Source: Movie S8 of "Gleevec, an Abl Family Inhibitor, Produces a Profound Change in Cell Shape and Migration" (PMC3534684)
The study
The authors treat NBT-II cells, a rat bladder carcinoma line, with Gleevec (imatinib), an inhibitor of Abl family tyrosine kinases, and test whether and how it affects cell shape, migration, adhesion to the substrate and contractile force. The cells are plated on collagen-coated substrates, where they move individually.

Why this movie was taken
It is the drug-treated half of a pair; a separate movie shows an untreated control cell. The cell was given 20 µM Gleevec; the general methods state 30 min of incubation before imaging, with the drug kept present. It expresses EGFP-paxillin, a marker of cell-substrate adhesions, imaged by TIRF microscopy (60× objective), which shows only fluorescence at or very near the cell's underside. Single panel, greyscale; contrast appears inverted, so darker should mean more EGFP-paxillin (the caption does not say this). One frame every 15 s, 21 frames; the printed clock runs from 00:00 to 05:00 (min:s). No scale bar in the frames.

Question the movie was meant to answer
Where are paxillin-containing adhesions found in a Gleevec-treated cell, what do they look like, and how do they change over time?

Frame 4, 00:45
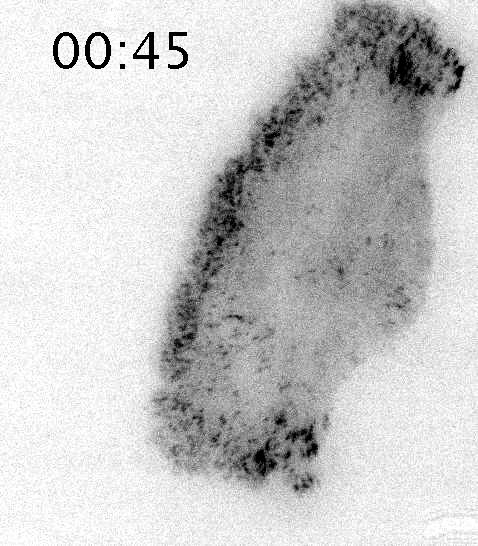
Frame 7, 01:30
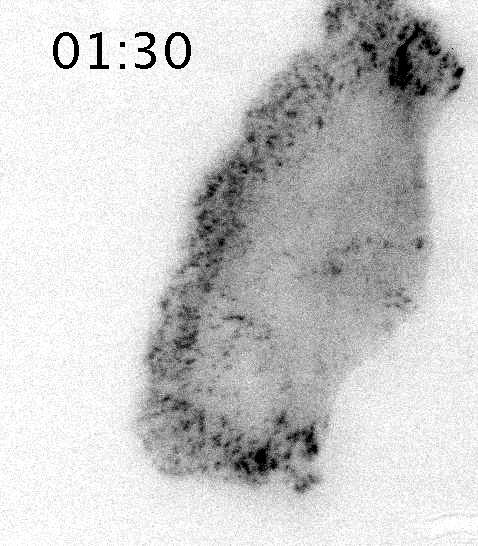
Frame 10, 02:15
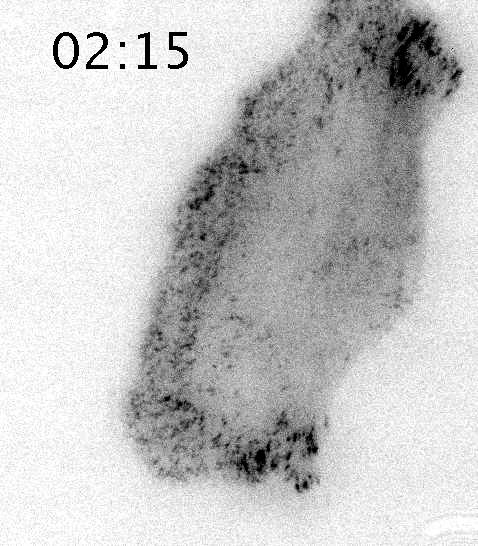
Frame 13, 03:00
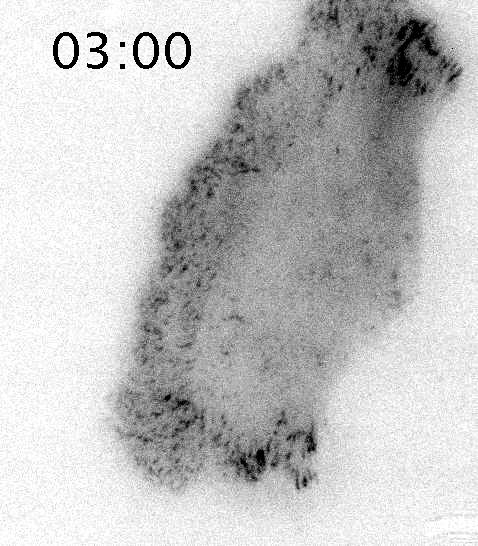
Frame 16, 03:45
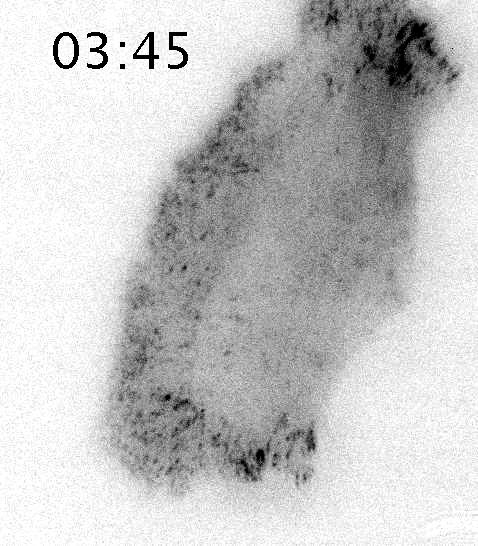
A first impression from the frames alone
Edge rows of adhesions may recur every couple of minutes, out of phase between neighbouring segments. Seen: the upper bulge has a compact edge row around 00:15 to 00:45, loosens as it advances, has a new edge row around 02:30, and the front shows edge rows again at 04:45 to 05:00. The segment below the dent is dense around 00:45 to 01:00 and again around 02:00. The notes describe single build-and-loosen events; the possible recurrence and the offset between neighbours go beyond that. Established knowledge: lamellipodia of other cells can alternate protrusion and pauses, with adhesions assembling in rows at the pauses. Inference: each bulge may run its own slow cycle, with rows marking former pause positions. Only two or three repeats fit in the movie.

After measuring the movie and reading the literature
No shown recurrence of edge adhesion rows
In one drug-treated cell a dense band of tiny adhesions behind the advancing edge fades and is left behind, and the later rows seen by eye are no stronger than random, steady formation of short-lived adhesions would give, so a repeating cycle is not shown.

The claim is that compact rows of paxillin puncta recur every couple of minutes at the front of a Gleevec-treated NBT-II cell, out of step between stretches, and mark pauses. The deciding test came out against recurrence. I compared later rises in paxillin just behind the edge with a random model in which short-lived, immobile spots form at a constant rate behind the measured, moving edge. No stretch exceeded it: 0 of 5 named and 0 of 10 equal segments. The test has modest power, detecting full pulsing in 28-57% of simulated segments, so weak bursts are not excluded.

What is seen is simpler. At the start a dense band runs all along the front. It stays on the substrate as the edge moves on, and fades. Afterwards the edge zone is patchier. Rows can be picked out by eye, at 01:45-02:30 below the dent and at 02:30 in the upper bulge, but their strength is what chance clustering gives. The upper bulge has no row at 04:45-05:00, and the wider segment below the dent has no second density peak near 02:00.

One index seemed to support re-formation. Edge density minus density further in rises by 0.51 in the upper bulge and 0.60 in the lower front, beyond the random model in 2 of 5 named segments. Most of that rise is the old band fading from the inner zone, not new adhesions at the edge. The stepwise resetting of the densest line is also expected by chance: 35 resets against 34.7-40.

The pause idea is not supported. The upper row appears as the edge slows, and density dips just after fast advance, but the row below the dent forms while the edge is fast and a near-stop in the middle makes no compact row. Paxillin left at a place tracks its own edge speed no better than distant stretches' speed. Density autocorrelation has no second peak, where a modest injected 8-frame oscillation produces one.

Four other movies were opened; none offers a like-for-like test.

The source paper already shows the rim and its rapid turnover, about 70 s per punctum (Figs 4, 5, S3). Nearest elsewhere is banded paxillin in CHO cells. Nothing new remains shown here. The cause of the early dense band is untested. Recording for 20 minutes at 2-5 s with focus lock and an actin marker, in several treated and control cells, would be needed.

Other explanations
1. Local irregular bursts of assembly, not periodic (about 12%). For: rows visible by eye at 01:45-02:30 below the dent and at 02:30 in the upper bulge. Against: 0 of 5 segments beat the null in edge density.
2. Slow local oscillators with rows at pauses (about 5%). For: upper row appears as the edge slows from 5.2 to about 1 px/frame; density dips one frame after fast advance (mean r -0.29, SEM 0.05 over ten non-independent segments) and is positive at 4-5 frames; one of ten edge-speed autocorrelation tests reached p 0.03 uncorrected. Against: no second peak in mean density autocorrelation (p 0.85), where an injected 8-frame oscillation of amplitude 0.06 gave 0.21; compactness autocorrelation significant in 0 of 10 segments; paxillin left at a place tracks its own edge speed no better than distant segments' (mean r 0.22 and 0.22); the row below the dent forms near peak speed and the near-stop of s150-210 at frames 18-20 shows no compact row.
3. A lateral wave (about 2%): upper-lower compactness lag of 1-2 frames (r 0.79-0.81; 0.62 at zero lag), from an index dominated by the fading old band.
4. Focus, scaling or drift as main cause (about 1%): present but small or at the wrong times.

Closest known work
PMC2829041 (opened by passages), the nearest: EGFP-paxillin TIRF in CHO.K1 cells, with banded adhesion patterns on high fibronectin consistent with alternating waves of protrusion and adhesion maturation. Same marker and method; different cell and matrix, no Gleevec, and bands of stable adhesions rather than short-lived puncta.
PMC2535565 (opened by passages): edge extension as a cycle of protrusion, new adhesions and lamellum advance; new adhesions appear in both advance and retraction. Different cells, with actin flow measured.
PMC3534684 (source, opened): rim and turnover.
Giannone 2004/2007, periodic lamellipodial contractions: seen only as citations in PMC2535565, not opened.
Left as new: nothing demonstrated by this movie.

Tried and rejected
My earlier reading, irregular staggered re-formation of rows, rested on the compactness rise and on staircase resets. The null in a check removed the resets (35 real, 34.7-40 expected), and a check showed the compactness rise to be mainly the old band fading. Compactness intervals in a check chose trough and peak after seeing the data; checks correct for that choice. Segment s180-210 was picked by eye. The first edge map clipped and was redone in a check. Drift estimation recovered an imposed shift. Speed-density lag, deposition against crossing speed, autocorrelation and cross-segment lag are in rivals. Cannot be run here: longer records, actin or myosin, treated against control repeats. The fifth movie was not opened.

